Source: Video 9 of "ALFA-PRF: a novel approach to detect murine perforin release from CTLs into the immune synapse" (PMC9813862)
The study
Perforin is a pore-forming protein of cytotoxic T cells. Because mouse perforin is hard to see in live cells, the authors add a short ALFA tag to its amino-terminus and image T cells with fluorescent anti-ALFA nanobodies in the medium.

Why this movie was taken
To image tagged perforin and target-membrane integrity together, in live T cells meeting target cells. Perforin-deficient (Prf1-/-) OT1 mouse CD8 T cells express tagged wild-type perforin (ALFA-PRF-WT) and Lifeact, an actin marker (grey; GFP in the main text, Scarlet in the movie caption). Targets are mouse EL4 cells pulsed with SIINFEKL peptide and labelled with Hoechst (blue, imaged only in the middle plane). Magenta: anti-ALFA nanobody, Alexa 647. Cyan: propidium iodide in the medium, which enters cells whose membrane is permeable. Spinning disk confocal 3D time-lapse, one side-on view. The clock (h:mm:ss) runs from 0:00:00 to 0:05:33. Scale bar 2 µm.

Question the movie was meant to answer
During contact between a T cell and a target, where and when, if at all, do nanobody and propidium iodide signals appear, and how do they relate in time?

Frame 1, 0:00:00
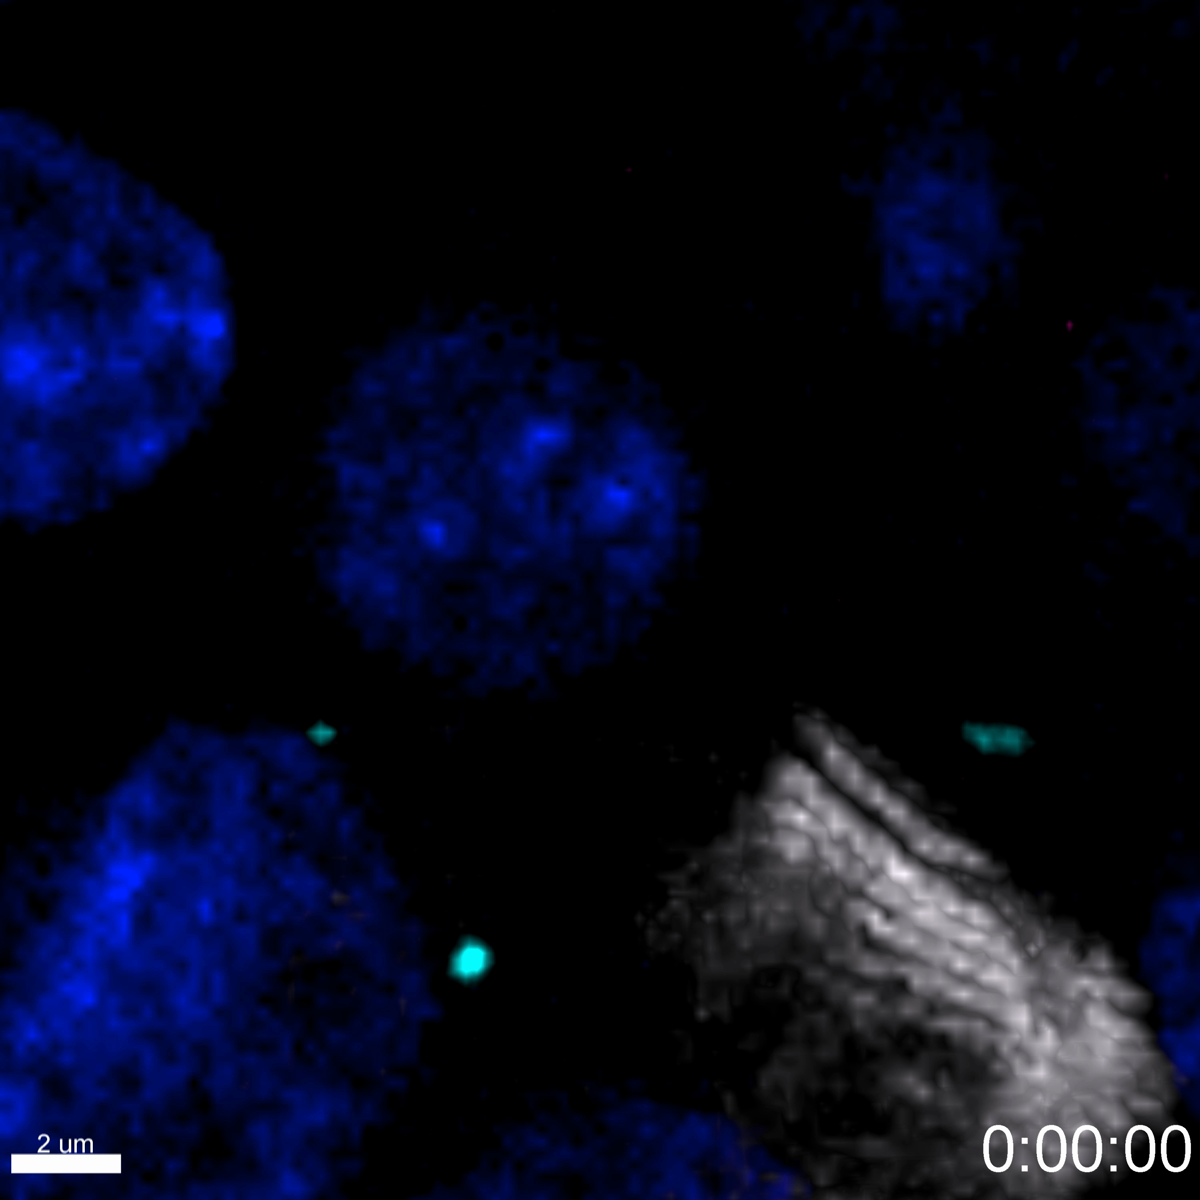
A perforin-deficient OT1 T cell rebuilt with ALFA-tagged perforin sits among EL4 targets presenting the SIINFEKL peptide its receptor recognises. Normally, such recognition reorganises cortical actin at the synapse and brings lytic granules there to fuse. Released perforin then binds the target membrane in a calcium-dependent way and assembles into pores that let granzymes in. Because the T cell makes no perforin of its own, any killing by this route must rely on the tagged protein. Nanobody in the medium cannot cross intact membranes, so it should report perforin only once secretion exposes it. Propidium iodide should flood a target through a breached membrane and brighten on its nucleic acids. The order of the two signals therefore tests whether exposure precedes permeabilisation.

At the start, the T cell is polarised, with Lifeact concentrated in ridged, roughly parallel folds along one face, probably a ruffling, lamellar front still exploring. Target bodies are unlabelled beyond their Hoechst-stained nuclei, so contact cannot be judged from this frame. No nanobody cluster marks the T cell, and no target nucleus has filled with propidium iodide. The few compact propidium iodide spots are probably debris from cells already dead, leaving no sign yet of perforin release or target damage.

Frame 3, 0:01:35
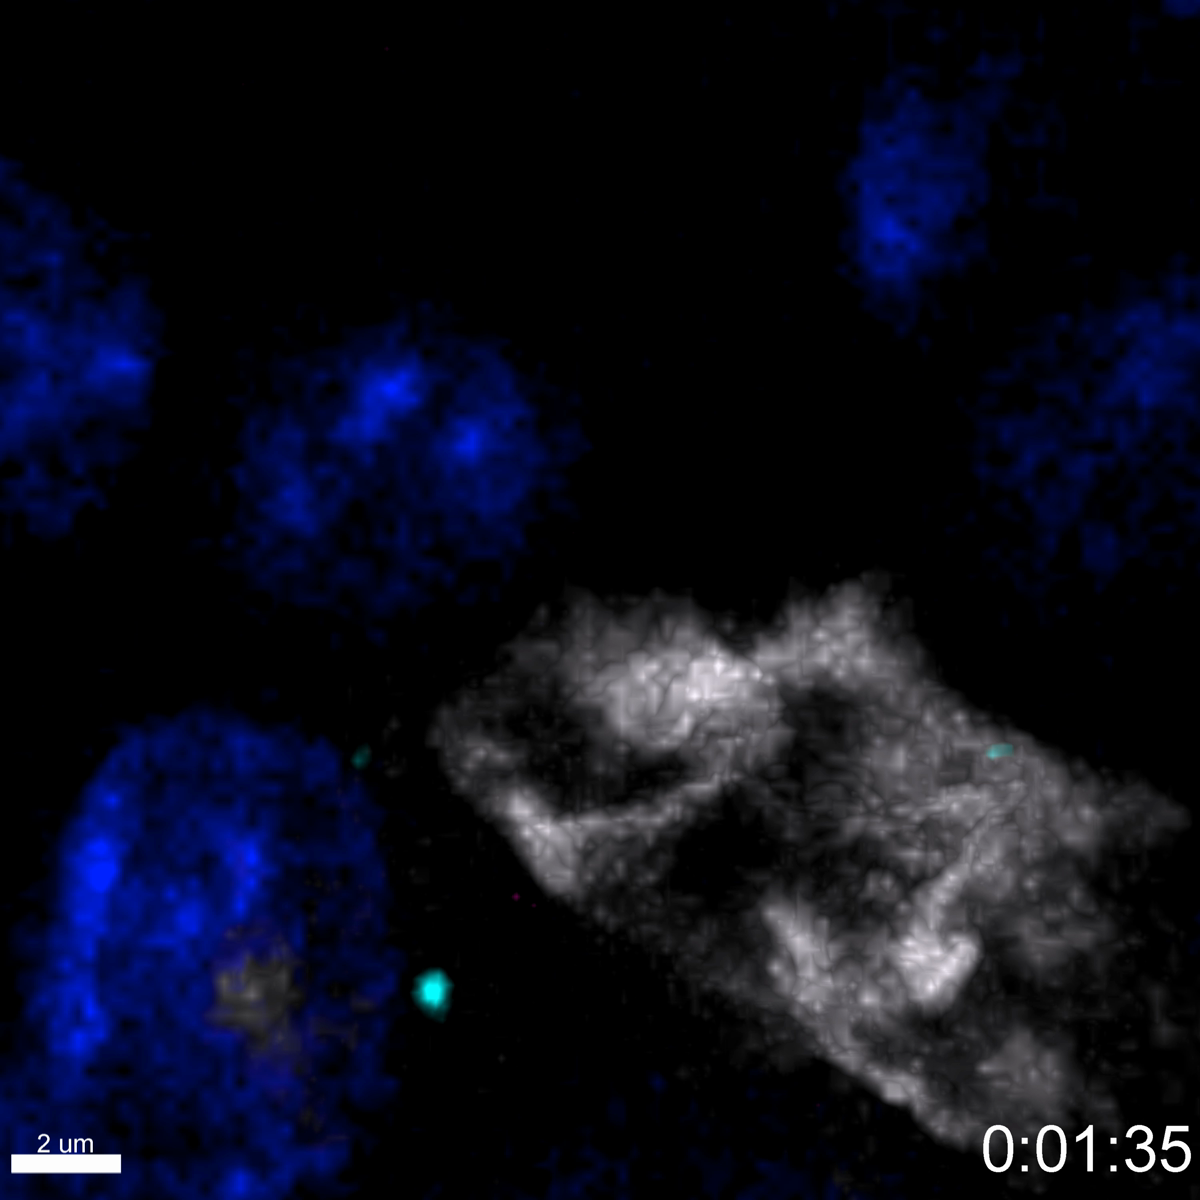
The T cell is advancing among the targets and rebuilding its cortex as it goes. Its front has gained roughly 4-5 µm by 0:01:35, consistent with actin-driven crawling or spreading, and now lies in the gap between the central target's nucleus and the large neighbouring one. The 0:00:48 image only repeats the first, so 95 seconds is the longest this advance took and its true speed is uncertain. The parallel folds have given way to a broad, uneven Lifeact sheet with dense patches at the front, a bright strand and actin-poor hollows. This turnover fits a transient ruffling front.

One hollow, rimmed by actin at the front, could be an early synapse clearing its cortical actin or the T cell folding around a target. Target membranes are unlabelled, so neither is established. The central nucleus has moved away from the T cell, but other nuclei have shifted too, so pushing is uncertain. A faint, separate Lifeact patch lies over the large target's nucleus, perhaps another Lifeact-positive cell out of focus.

No nanobody cluster has formed; the isolated specks resemble those at the start. Target nuclei still exclude propidium iodide, so neither perforin exposure nor membrane damage is detectable.

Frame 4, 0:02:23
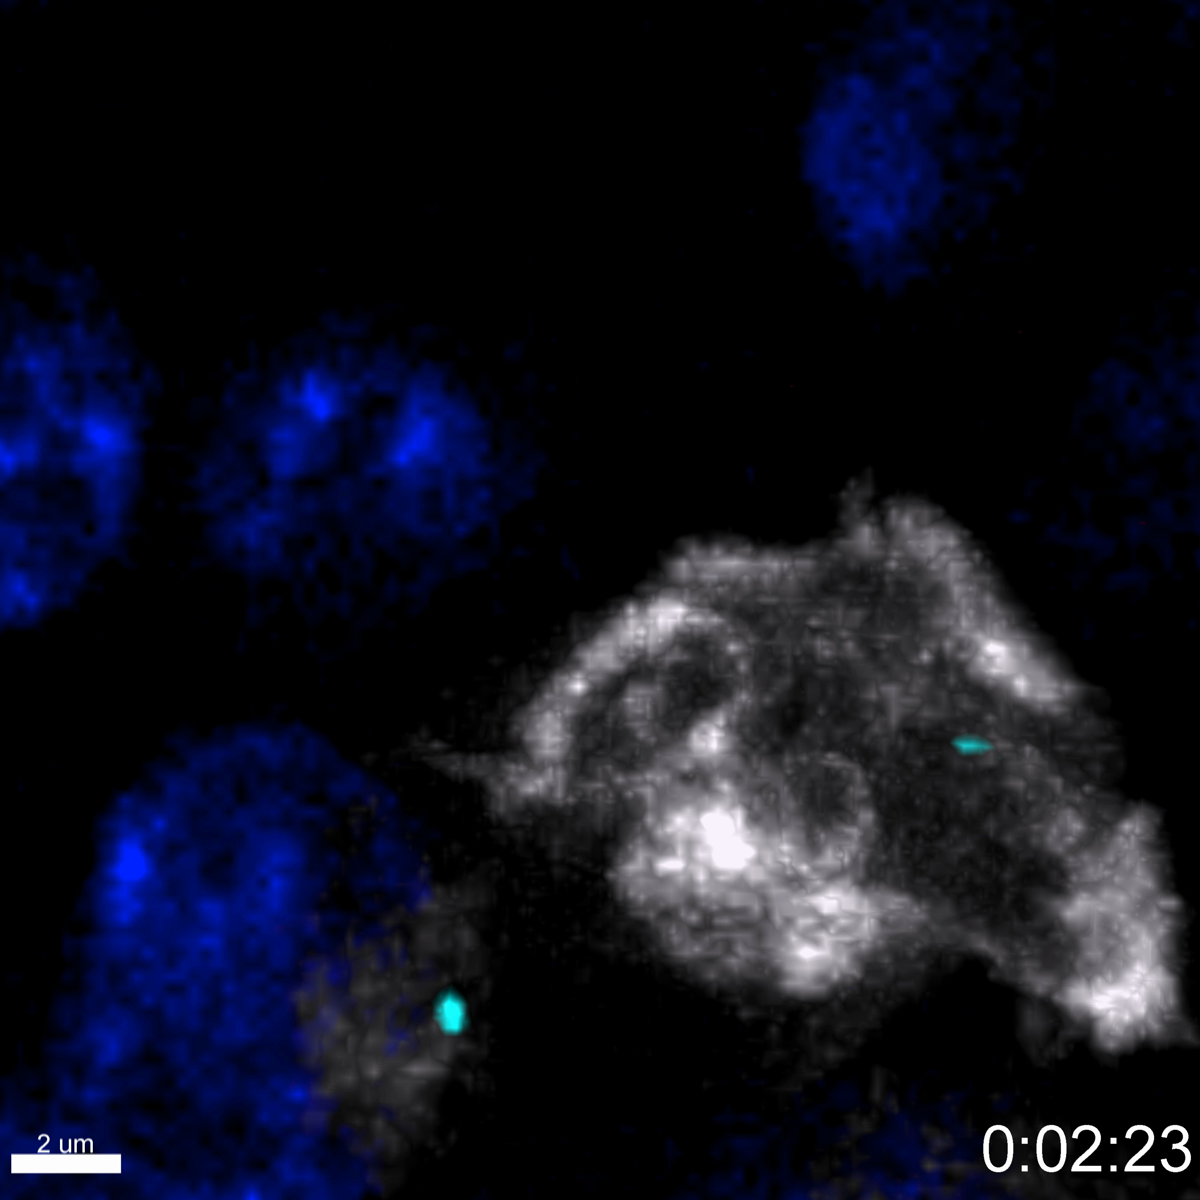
The T cell has stopped pushing into the gap and is redistributing its cortical actin. Its former leading tip has pulled back by roughly 1 µm, leaving a thin spike that could be a retraction fibre or a filopodium, while the face away from the large target nucleus has bulged outward by about 1-2 µm. The steady advance suggested earlier was therefore probably one probing protrusion.

Lifeact now concentrates in marginal bands and dense patches around a broad actin-poor centre. In other cytotoxic T cells, actin clears from the synapse centre and collects at its rim before granules fuse, so this could be early synapse formation. Ruffling or a shape change would look similar, and the contact surface cannot be identified. Two actin-rimmed rings, about 1-2 µm across, are larger than typical lytic granules and may be membrane cups or folded ruffles.

No nanobody cluster appears, and target nuclei still exclude propidium iodide, whose two compact spots persist. Any actin clearing has not yet produced detectable perforin exposure or membrane damage.

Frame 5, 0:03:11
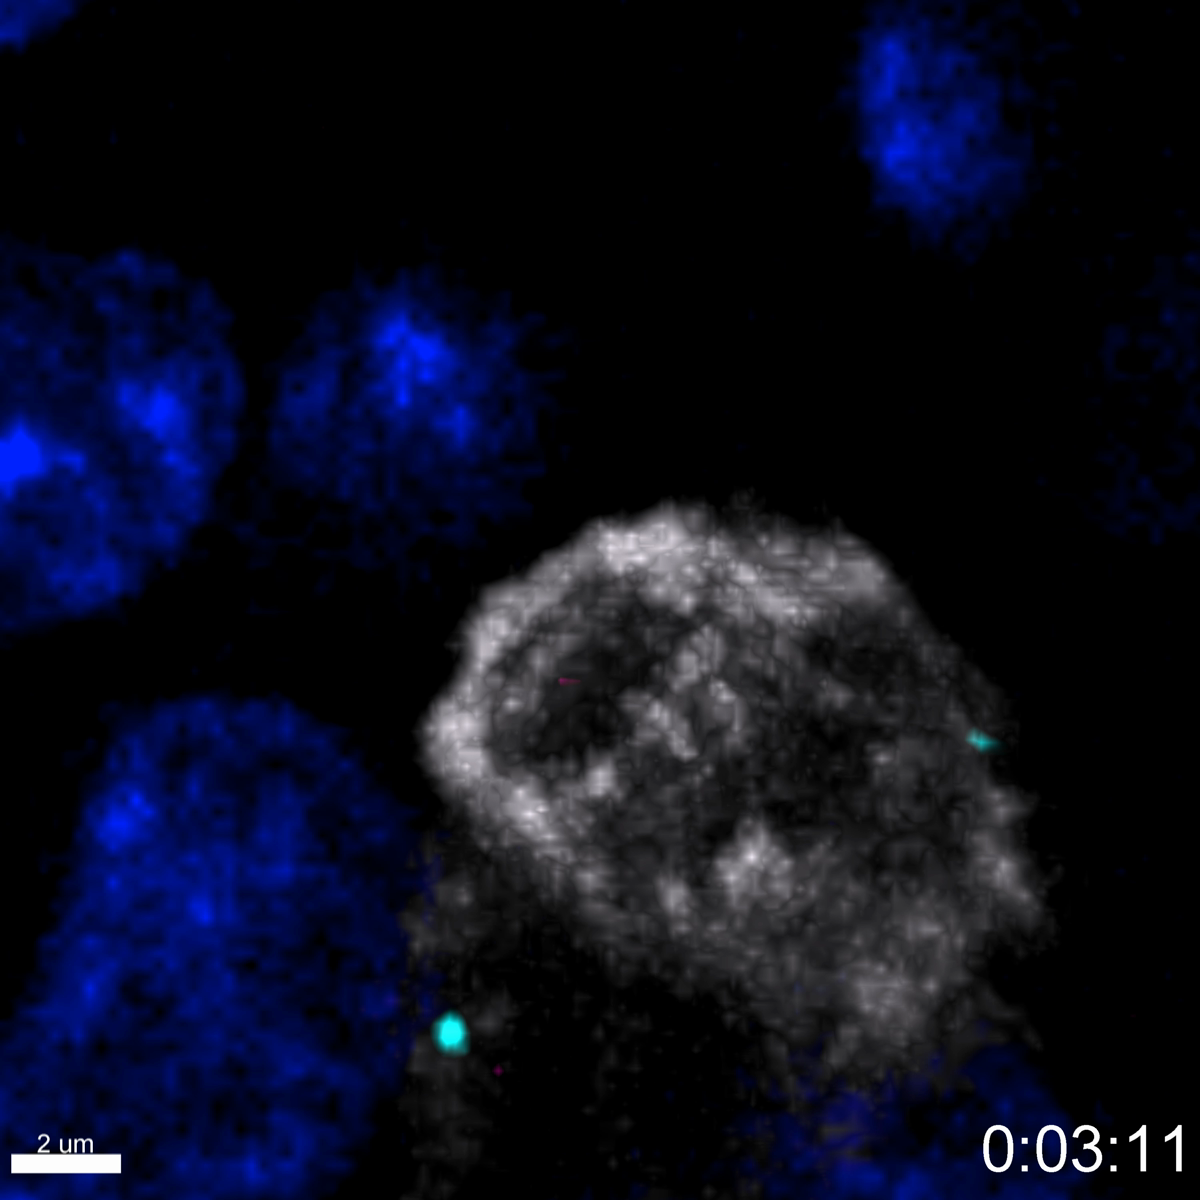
The T cell is pulling itself together and moving toward the targets on its leading side. Its front has advanced about 1.5 µm toward the large target nucleus while its trailing corner has drawn in by nearly 3 µm, so the pause at 0:02:23 was brief. The dense Lifeact masses on its underside have largely dispersed, and actin now forms a thick, nearly continuous band around a hollow about 2-3 µm across at the front.

This arrangement strengthens the case for a forming synapse, with a peripheral actin ring around a cleared secretory zone. A membrane cup or ruffle could still look similar, and the target surface remains unseen.

One tiny nanobody speck lies within the hollow, where exposed perforin would be expected. An equally strong speck lies outside the cell, so this one cannot be told from background and is not evidence of secretion. Target nuclei still exclude propidium iodide. Its fainter spot stayed put as the T cell's edge drew in to it, consistent with debris.

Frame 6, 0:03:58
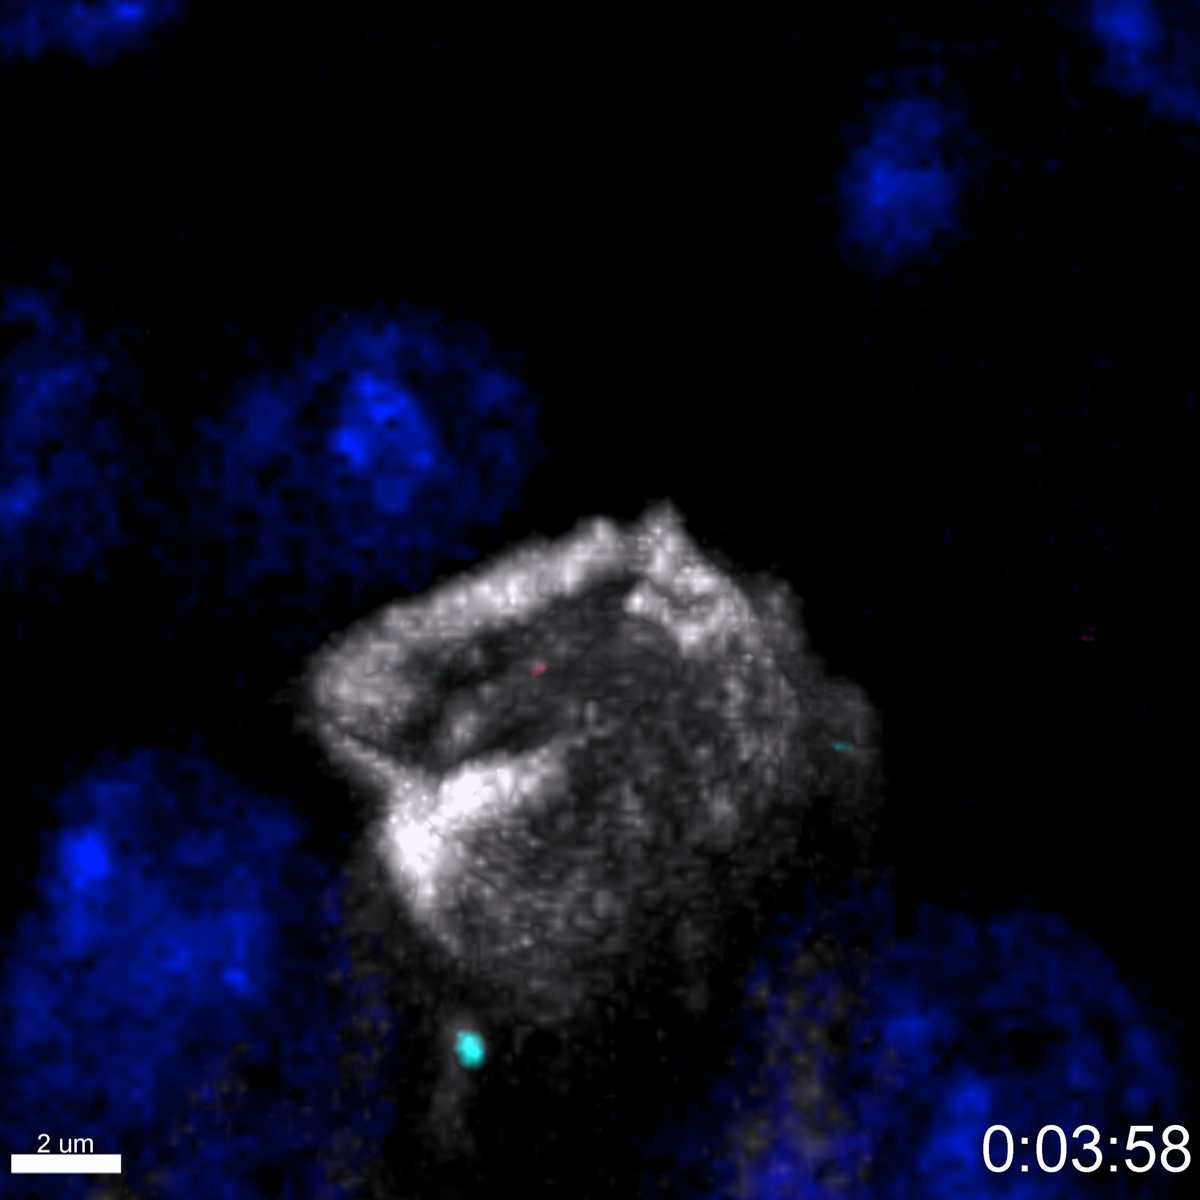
The T cell is committing its actin to one face, and the synapse reading is now stronger. Its front has advanced about 2 µm while its rear has drawn in by about 3 µm. Lifeact has condensed into a thick rim around a hollow that has lengthened to roughly 4-5 µm, with one straight side along the central target's nucleus and a dense new mass on the opposite side. In other cytotoxic T cells, lamellipodial actin moves to the synapse perimeter and leaves an actin-poor centre, where granules later fuse (PMC4448150). With target membranes unlabelled, a large membrane fold or cup remains possible.

A nanobody speck again lies inside the hollow, about 0.5 µm from its earlier position and no larger. Its recurrence in the expected place could mark a first trace of exposed perforin, but it is no stronger than the background specks seen outside the cell, so secretion is unproven. Target nuclei still exclude propidium iodide.

The fainter propidium iodide spot, which had stayed put until the T cell's edge reached it, has now travelled about 2.6 µm with the retracting rear. It is probably debris stuck to the T cell.

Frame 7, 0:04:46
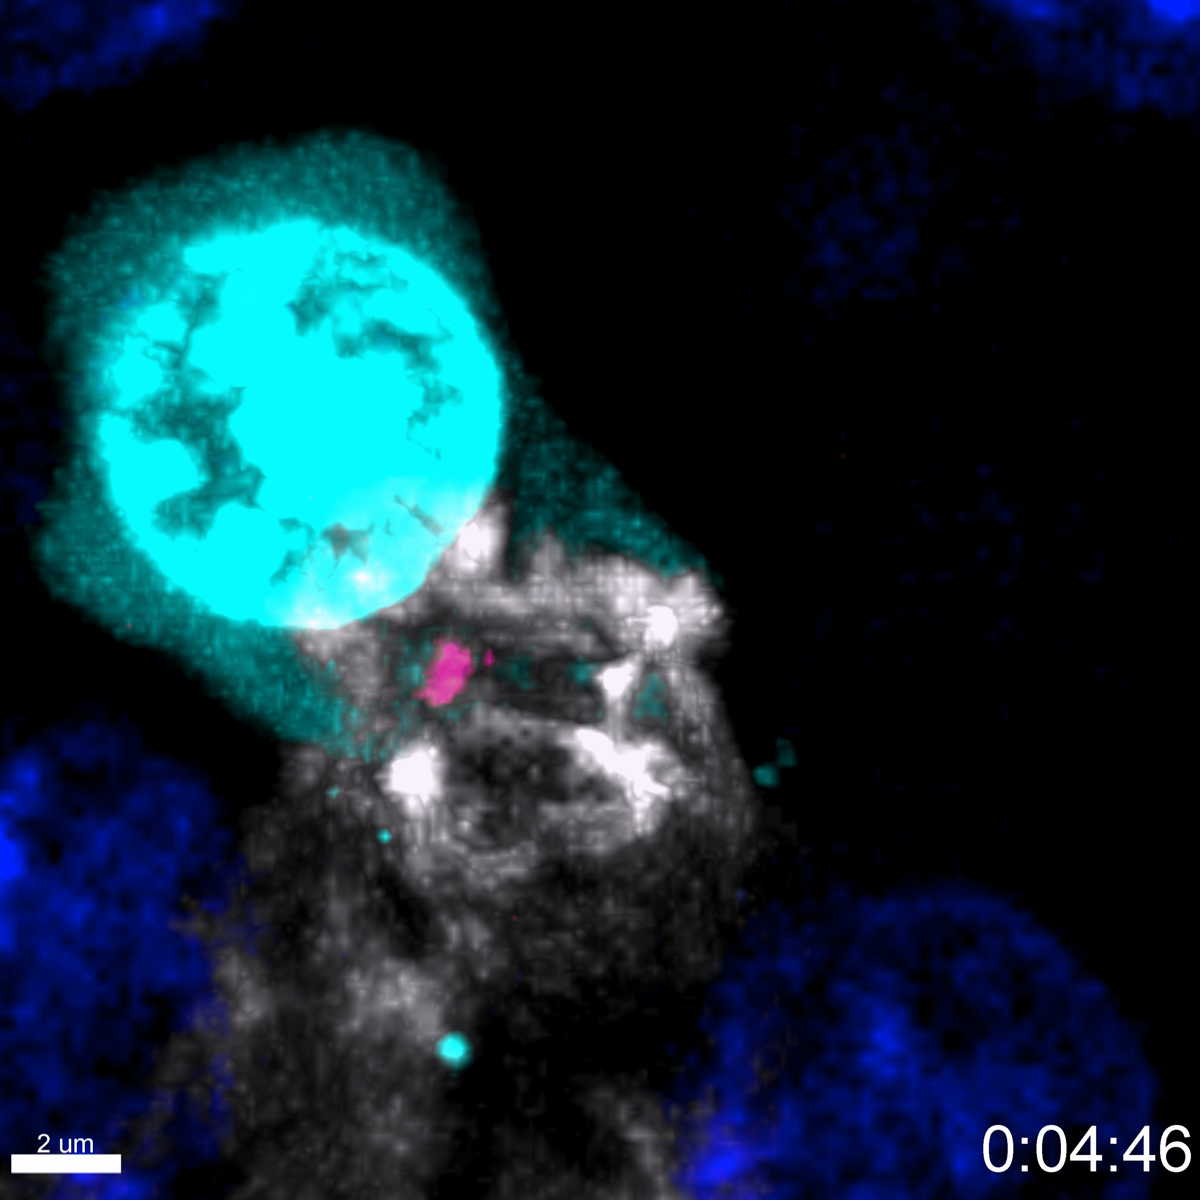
The T cell has struck the central target: perforin is now exposed at their contact, and the target's membrane has been breached. A nanobody cluster about 1.3 µm long lies in an actin-poor hollow, as expected if lytic granules fused there. Propidium iodide has saturated most of the target's nucleus and more weakly filled its cytoplasm, probably through perforin pores. So much dye within 48 seconds suggests a substantial leak. Targets can repair perforin lesions with ESCRT proteins (PMC9288431); whether this one will is not shown.

The dye also reveals the target's body, which reaches the T cell's actin rim and shows faintly within the hollow. This favours a synapse over the free membrane fold I had kept open. Exposure followed the first clear ring by about 95 seconds at most, faster than the six-minute average for granules to arrive in other cytotoxic T cells (PMC4448150), so contact may have begun earlier. Lifeact there is breaking into dense patches, and a second actin-rimmed hollow has opened just behind the first. Dim Lifeact now spreads beside the T cell's rear, possibly part of another cell.

Neighbouring targets and the T cell still exclude the dye, so damage is confined to one partner. Both main signals arose since 0:03:58, leaving their order unresolved. The earlier hollow specks cannot settle it, because background specks are as strong.

